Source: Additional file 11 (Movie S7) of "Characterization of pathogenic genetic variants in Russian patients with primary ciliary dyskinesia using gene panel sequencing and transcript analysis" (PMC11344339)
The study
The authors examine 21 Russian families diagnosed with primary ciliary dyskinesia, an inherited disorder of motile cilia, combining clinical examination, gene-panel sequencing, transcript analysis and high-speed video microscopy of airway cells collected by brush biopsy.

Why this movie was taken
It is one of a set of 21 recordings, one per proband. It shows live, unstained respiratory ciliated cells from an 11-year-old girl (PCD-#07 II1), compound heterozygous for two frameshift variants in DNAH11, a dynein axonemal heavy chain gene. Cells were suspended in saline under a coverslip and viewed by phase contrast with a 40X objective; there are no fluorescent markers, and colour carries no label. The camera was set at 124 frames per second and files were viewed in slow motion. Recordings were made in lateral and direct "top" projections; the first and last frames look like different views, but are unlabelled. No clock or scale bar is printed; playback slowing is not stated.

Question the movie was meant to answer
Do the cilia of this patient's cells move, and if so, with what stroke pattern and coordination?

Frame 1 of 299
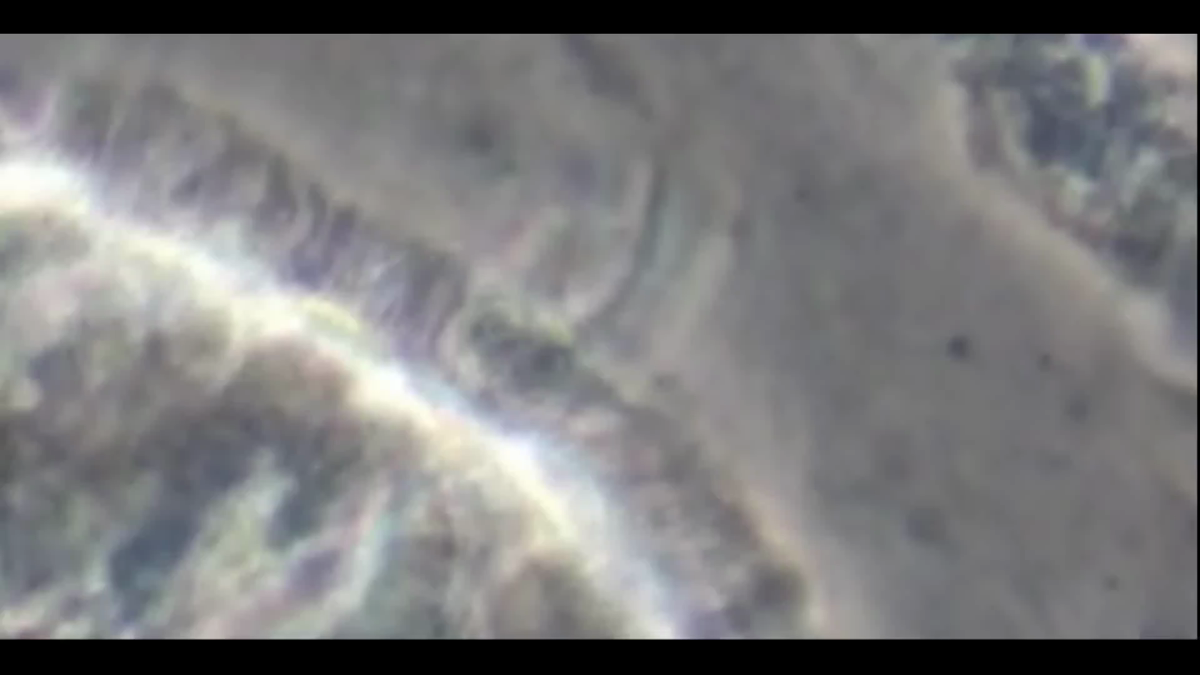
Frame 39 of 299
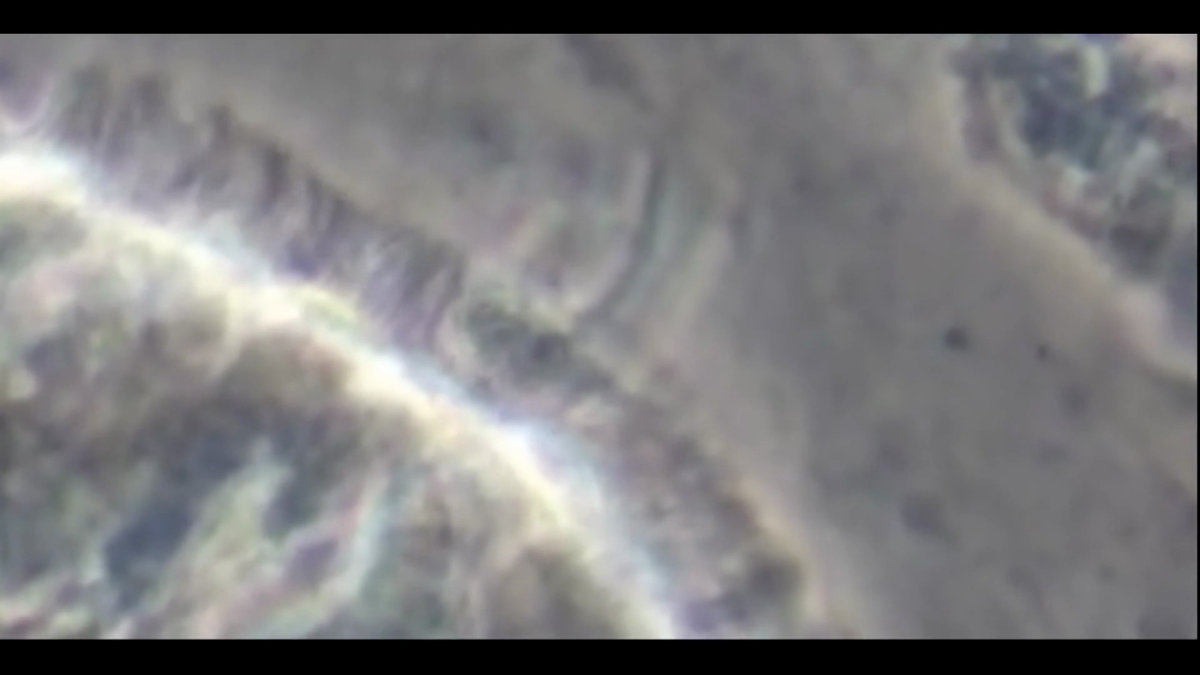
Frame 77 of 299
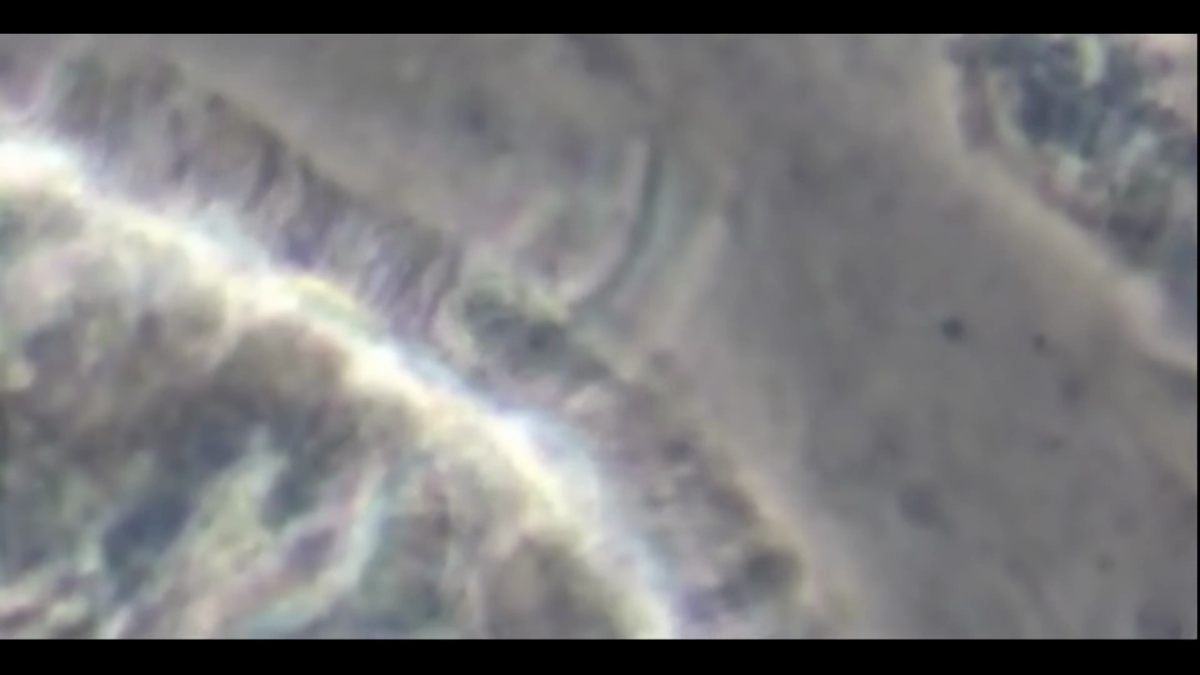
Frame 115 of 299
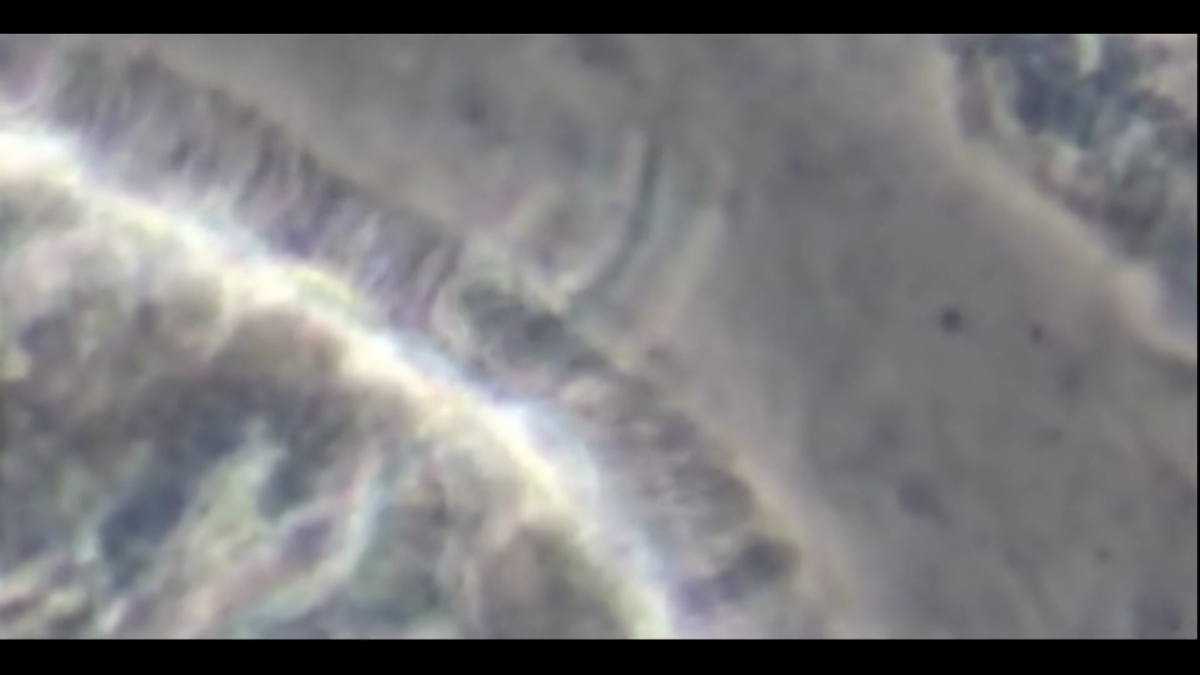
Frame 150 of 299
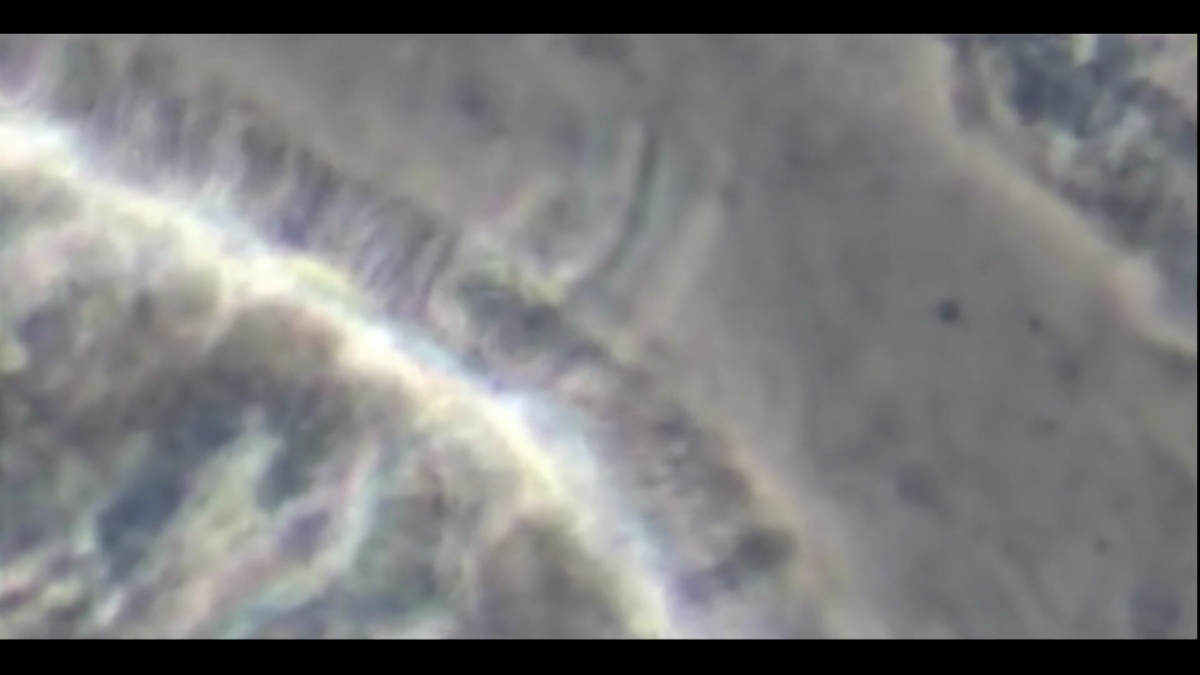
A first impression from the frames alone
Beat rate and amplitude change in a step along one sheet, and the fastest cilia move least. Seen in frames (notes from every frame): wide arching strokes repeat about every ten frames far from the clump, while a small upright tremble repeats about every six frames beside it, stable through frame 150. Established knowledge: DNAH11 loss is associated with stiff, shallow and sometimes fast beating, but that is usually scored per patient. Inference: one genotype may support two beat modes in neighbouring cells. Extra viscous load or tethering by the clump would be expected to slow cilia, so load alone does not easily explain a faster beat there. Caution: a shaft crossing the same place twice per stroke can double the apparent rate, so six frames might be a harmonic of about twelve.

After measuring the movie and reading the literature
Cilia along one strip beat at different rates
Along one strip of airway cells from a girl with a DNAH11 cilia disorder, cilia beside a debris clump tremble about 1.6 times as often as those furthest from it, with roughly a tenth to a fifth of the sideways swing, but whether this follows cells, the clump or the viewing angle is untested.

First, what could not be tested: cell borders are not resolved, single tips were not tracked, swing is only a projection, and there is no healthy control or clump-free strip. The claim is therefore about places along one strip, not about cells or DNAH11.

The cilia in frames 1-150 do not share one rate. Far from the debris clump, 4 of 4 tracked patches repeat at 0.093-0.105 cycles per frame, about every ten frames. Near and under the clump, 5 of 5 repeat at 0.158-0.174, about every six. Brightness spectra agree, and the near-clump rates hold in all three thirds of the clip. The reader's ten and six frames are right.

The main worry was that a shaft crossing one place twice would double its rate. Tracking sideways velocity, which separates forward from backward motion, gives only 3-6% half-rate power in 4 of 5 near-clump patches. The fifth has 20%. In the transition zone all four patches have 20-66%, so doubling remains possible there.

Three results go against the finding as written. Swing falls from 10-12 px to 1-2 px, but smoothly across the transition, not in a step. Beyond the clump, 3 of 5 patches beat near 0.12 with small swing, and a mixed patch at 0.168 swings 6.7 px, so fast does not generally mean small. The rates in the transition and far beyond the clump are not stable between thirds. My drift correction also adds slight jitter near 0.1; unregistered frames nevertheless show the same rate contrast.

Patches with different rates appear in both other DNAH11 movies, 2 of 5 opened. HYDIN and ZMYND10 cilia beat too slowly for the method to decide. The CFAP300 movie, described as immotile, gives no periodic patches. This neither shows nor excludes a link to DNAH11.

The best account is independent beating of cells or small groups, some perhaps with the stiff fast stroke known for DNAH11 loss; that is inference. The small swing may come from tethering or tilt. Trapping the tip of an isolated cilium cut its swing with only a slight frequency change, so restraint may explain the swing, less easily the faster beat.

The source paper says these patients' cells are predominantly paralysed or show hyperkinetic stiff strokes, with no rates in the passages read. Varied beating within one DNAH11 genotype is published between siblings. What is left is one measured within-strip example, of a known kind.

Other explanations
1) Doubled rate (shaft crossing twice): against in 4 of 5 near-clump patches; not excluded in 1 of 5 there nor in 4 of 4 transition patches. As whole explanation 0.07.
2) Clump restrains the cilia: for, the small motion is beside and under it; in isolated mouse cilia trapping the tip cut the swing with only a slight frequency change (PMC6197291). Against, higher viscosity slowed those cilia, and small motion also occurs beyond the clump. Contributor to small swing 0.45; to the higher rate 0.15.
3) Stroke plane tilted to the viewer, or focus: for, swing is a projection, patch tracking under-reads mixed motion, and the decline is smooth. Against, tilt cannot change a fundamental rate. Contributor to small swing 0.45.
4) Codec, flicker, drift or registration: different rates in the same frames, also in unregistered data. 0.03 for the main contrast; higher for the weak 0.12 motion beyond the clump.
5) Sampling injury, ageing or temperature giving cell-to-cell differences: not testable; contributor 0.3.

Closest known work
Nearest: PMC7690114 (opened, passages): siblings homozygous for one DNAH11 variant range from minimal movement to hyperkinetic strokes. Same: one genotype, several beat behaviours. Differs: between children; rate given as a mean.
PMC3562218 (opened, passages): scores dyskinesia by its extent along an edge and gives percentages of beat types per patient. Differs: no rate map along one strip in the passages read; search for DNAH11 gave no passage.
PMC10394421 (opened, passages): pixelwise frequency maps in cultured airway cells. Differs: cultured cells, no swing.
PMC6197291 (opened, passages): isolated mouse tracheal cilia under load; viscosity slows 4.9 to 3.0 Hz and swing 3.6 to 2.9 um; trapping cuts swing. Differs: single demembranated cilium.
PMC6467870 and PMC3934921: search results only, not opened.
Left as new: measured, within-strip rate differences in one DNAH11 patient, n = 1 strip.

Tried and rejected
A check failed on an import. Phase-correlation drift correction failed mid-clip, replaced in a check. 'Single step' and 'fastest move least' rejected. Earlier draft's 'about a fifth' of the swing corrected: 1.0-2.2 against 10.3-12.0 px is about 8-21%. Earlier count of 3 of 5 movies cut to 2 of 5: ZMYND10's 0.066 and 0.073 differ by less than the resolution; its small 0.109-0.110 patches are scattered and not counted. MOESM13 segment 1 has 128 near-duplicates of 201 frames and was not used; in segment 2, 38 were removed, and the rate ratio is about 1.4 with or without them, though sampling may be uneven. MOESM12 segment 1 gave one clear rate, 0.153 (other patches at the 0.062 floor), so no mosaic there. The main movie's second view has 0.07-0.14 patches with half-rate power 0.11-0.41, too weak to use. Other movies were not drift-corrected.

